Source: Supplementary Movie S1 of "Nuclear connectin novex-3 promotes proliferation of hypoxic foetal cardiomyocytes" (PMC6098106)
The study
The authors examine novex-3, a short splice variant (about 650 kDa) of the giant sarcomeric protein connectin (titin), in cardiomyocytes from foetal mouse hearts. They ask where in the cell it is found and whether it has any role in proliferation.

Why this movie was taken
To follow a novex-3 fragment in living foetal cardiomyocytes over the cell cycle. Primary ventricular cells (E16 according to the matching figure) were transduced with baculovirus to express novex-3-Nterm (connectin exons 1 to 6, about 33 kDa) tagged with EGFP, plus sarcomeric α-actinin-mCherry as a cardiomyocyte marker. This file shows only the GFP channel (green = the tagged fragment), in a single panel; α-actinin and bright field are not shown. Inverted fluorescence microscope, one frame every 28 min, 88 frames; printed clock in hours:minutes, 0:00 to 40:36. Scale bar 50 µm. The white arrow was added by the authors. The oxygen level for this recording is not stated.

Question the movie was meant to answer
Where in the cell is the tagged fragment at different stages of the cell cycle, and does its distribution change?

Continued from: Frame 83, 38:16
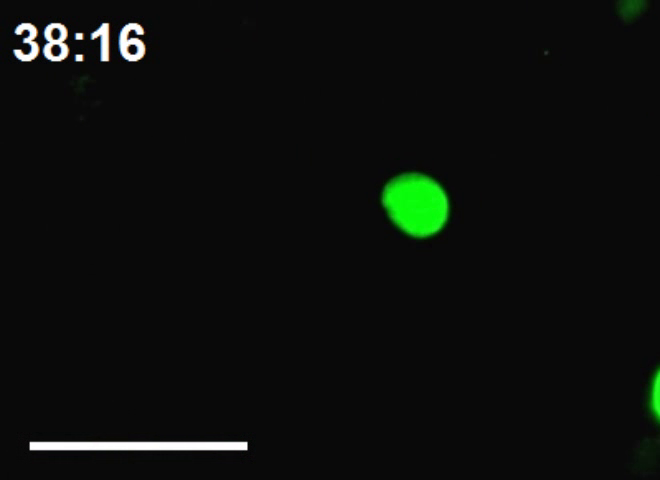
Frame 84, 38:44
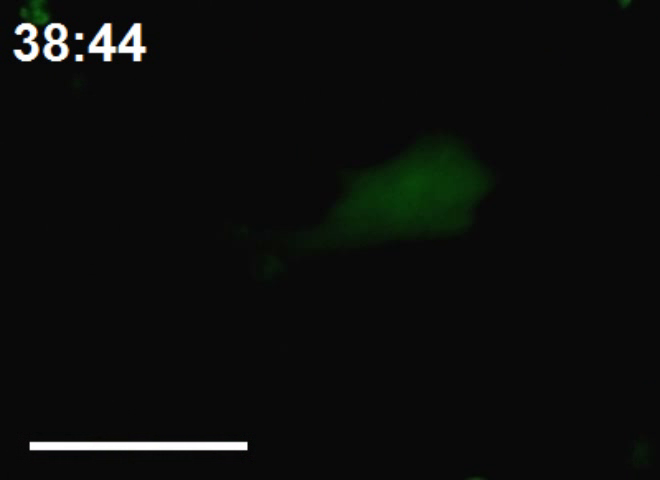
The arrowed cell has probably entered mitosis and broken down its nuclear envelope. Within one 28-minute interval, novex-3-Nterm goes from a saturated nucleus to a dim, fairly even fill of the cell body, about 37 µm long with a tapering tail; α-actinin in the companion recording shows the cell, with its thin tail, to be about 90 µm long. Release from about 15 µm of nucleus into this larger volume would dilute the fragment sharply, so the loss of brightness need not mean degradation. The even spread also suggests that it is not firmly held on chromatin at this stage, whatever retained it before. The brighter centre probably marks the thickest part of the cell.

The nuclear rounding at 38:16 may therefore have been late prophase, rather than the release of load I preferred. The cell stays spread instead of rounding up, and no chromosome plate shows, so rupture of the strained nucleus or dying remains possible. Fragment re-entering two daughter nuclei would settle it.

A granular labelled cluster, perhaps a blebbing cell, appears at the far field corner.

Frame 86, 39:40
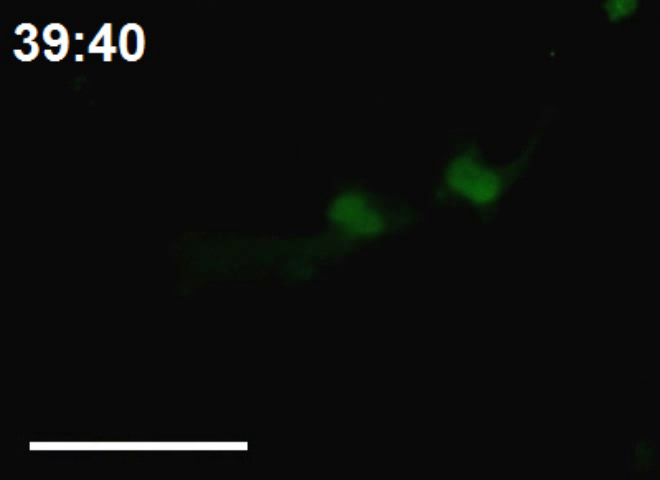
The arrowed cell has divided its nucleus, and the two daughter nuclei have concentrated novex-3-Nterm again. This settles 38:44 as mitotic envelope breakdown, not nuclear rupture or death, and makes the rounding at 38:16 probably prophase.

At 39:12 the fragment still fills the cell body, which has a shallow waist, about 12.5 µm against 15 to 17 µm on either side. Each half holds a dark patch, about 20 µm apart, probably separated chromatin excluding the fragment in late anaphase or telophase. α-actinin striations are absent then in the companion recording, as expected: cardiomyocytes in other work dismantle Z-discs for mitosis (PMC4467976). By 39:40 two bright oval nuclei, about 13 by 9 µm, lie roughly 28 µm apart as the cytoplasm around them dims.

Return within one interval fits released fragment re-entering by import or binding through re-formed envelopes; new synthesis alone would hardly empty the cytoplasm. The dark gap between the nuclei does not show that the cell has split, because import empties that cytoplasm too. α-actinin still joins the halves across a dimmer bridge about 10 µm wide, so the furrow is probably ingressing but cytokinesis is not complete. Both halves extend processes, so the mother never rounded up fully.

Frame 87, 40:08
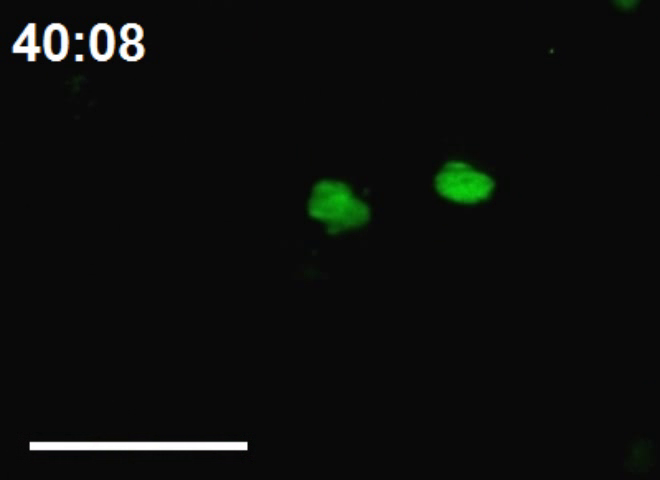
The two daughter nuclei are finishing the return of novex-3-Nterm. Both brighten while the cytoplasm and long tail, visible 28 minutes earlier, fall almost to background. Opposite changes in the two compartments fit continued import or nuclear binding better than new synthesis, although sharper focus probably exaggerates them. The processes lose their fragment but do not retract: α-actinin in the companion recording still fills them, and still joins the two halves.

The daughter nuclei are probably expanding and reshaping in early G1. The one nearer the tail broadens to about 14 by 12 µm and becomes lobed, with a brighter central ridge, while its sister stays a brighter, more compact oval with a small cap set off by a dark crease. Uneven envelope reassembly, or cytoskeletal load as the cell respreads, could produce these lobes and folds. The brightness difference may reflect thickness rather than unequal inheritance. Fine mottling may be chromatin or nascent nucleoli excluding the fragment. The nuclei stay about 29 µm apart, so the fast separation is over.

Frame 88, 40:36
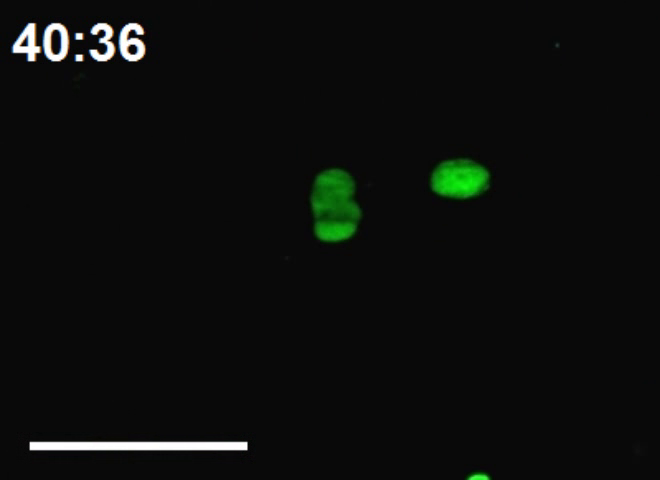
Both daughter nuclei hold novex-3-Nterm, with no visible cytoplasmic label, so their nuclear barriers are working and re-entry is largely complete. They remain about 29 µm apart but reshape differently. The tail-side nucleus lengthens to about 17 by 11 µm, with a waist and a straight dark band setting off a brighter end lobe. The band is still faintly labelled, so the lobes are probably joined. In the companion recording an α-actinin strand runs exactly along the band, so a re-forming myofibril probably presses into the nucleus. Its sister absorbs most of its cap into a smooth 14 by 9.5 µm oval; a faint central void may be a re-forming nucleolus.

α-actinin is striated again, so sarcomeres are rebuilding as the nuclei re-form. A row of α-actinin puncta crosses between the nuclei and may mark a new cell border, but α-actinin remains continuous on both sides, so two separate cells or one binucleate cell cannot yet be told apart.

Over the recording, the fragment is nuclear in interphase, cell-wide in mitosis and nuclear again about an hour after release. This shows that its distribution follows the nuclear envelope, not that it drives division, and full-length novex-3 could behave differently.

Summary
Connectin normally spans from Z-disc to M-line, and novex-3 shares its N-terminus. Here a tagged N-terminal fragment accumulates in the nucleus of the arrowed cell, probably through import or binding there, and stays there from 0:00 to 38:16. Companion recordings of the field show striated α-actinin in this cell, so it is a cardiomyocyte. The fragment is probably excluded from nucleoli, seen as dark voids where saturation eases (17:44 to 26:36, 35:00). During this long interphase the nucleus wanders, turns, dents and recovers, probably under cytoskeletal or contractile load. Rounding at 38:16 is probably prophase. At 38:44 the fragment fills a cell body about 37 µm long, so the nuclear envelope has broken down. At 39:12 the body has a shallow waist, with a dark, probably chromatin-filled, patch in each half, and α-actinin has lost its striations. By 39:40 two daughter nuclei have regained most of the fragment, and by 40:36 no cytoplasmic label is visible and striations are back. Nuclear division is complete; cytokinesis is probable but unproven, because α-actinin still joins the halves at the end. Among the other labelled cells, one spindle-shaped neighbour retracts, a rounded, blebbing cell moves through the field, and a small isolated cell contracts, then bursts at about 9:48; none visibly divides.

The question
The movie answers this clearly for one cell. The fragment is nuclear in interphase (0:00 to 38:16), spreads through the cell at mitosis (38:44, 39:12) and returns to both daughter nuclei (39:40 to 40:36), so its distribution changes with the nuclear envelope. Nuclear novex-3 in foetal cardiomyocytes is also reported by later work (PMC11178842). The answer is only partial for finer stages: G1, S and G2 cannot be separated without a DNA or cell-cycle marker, and mitosis occupies just two or three frames. Saturation hides modest changes in amount, and modest Z-disc binding of the fragment could be lost beneath the nuclear glare. One division cannot show a role in proliferation, and full-length novex-3 may behave differently.

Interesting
A dark band crosses the mother's nucleus from 21:28 to about 25:12, and a similar band marks one daughter at 40:36. α-actinin strands continue in line with the first and run along the second, so myofibrils probably groove these nuclei (likely; a fold is less so). Imaging actin, α-actinin and lamin in three dimensions, then inhibiting myosin, would test this.

Whether the cell finally split is open. Foetal cardiomyocytes might finish cytokinesis after the movie ends or stay binucleate; both outcomes occur in stem-cell-derived human cardiomyocytes (PMC8880351). A membrane or midbody marker and a few more hours would decide.

The daughter nuclei look dimmer than their saturated mother, one more so than the other. Thinner nuclei spread over more area, incomplete re-entry, fragment loss or unequal inheritance could explain this (low confidence, because saturation prevents totals). Unsaturated z-stacks summing fragment per cell, with photobleaching of the nucleus to measure import, would separate these.

The spindle-shaped neighbour (0:00 to 8:24) and the blebbing cell (8:24) carry fragment throughout the visible body without evident mitosis. Both are bright for α-actinin, so a different cell type is unlikely; high expression or a failing nuclear barrier in stressed cells could do this (low confidence). DNA and viability markers, with expression titrated, would distinguish them.

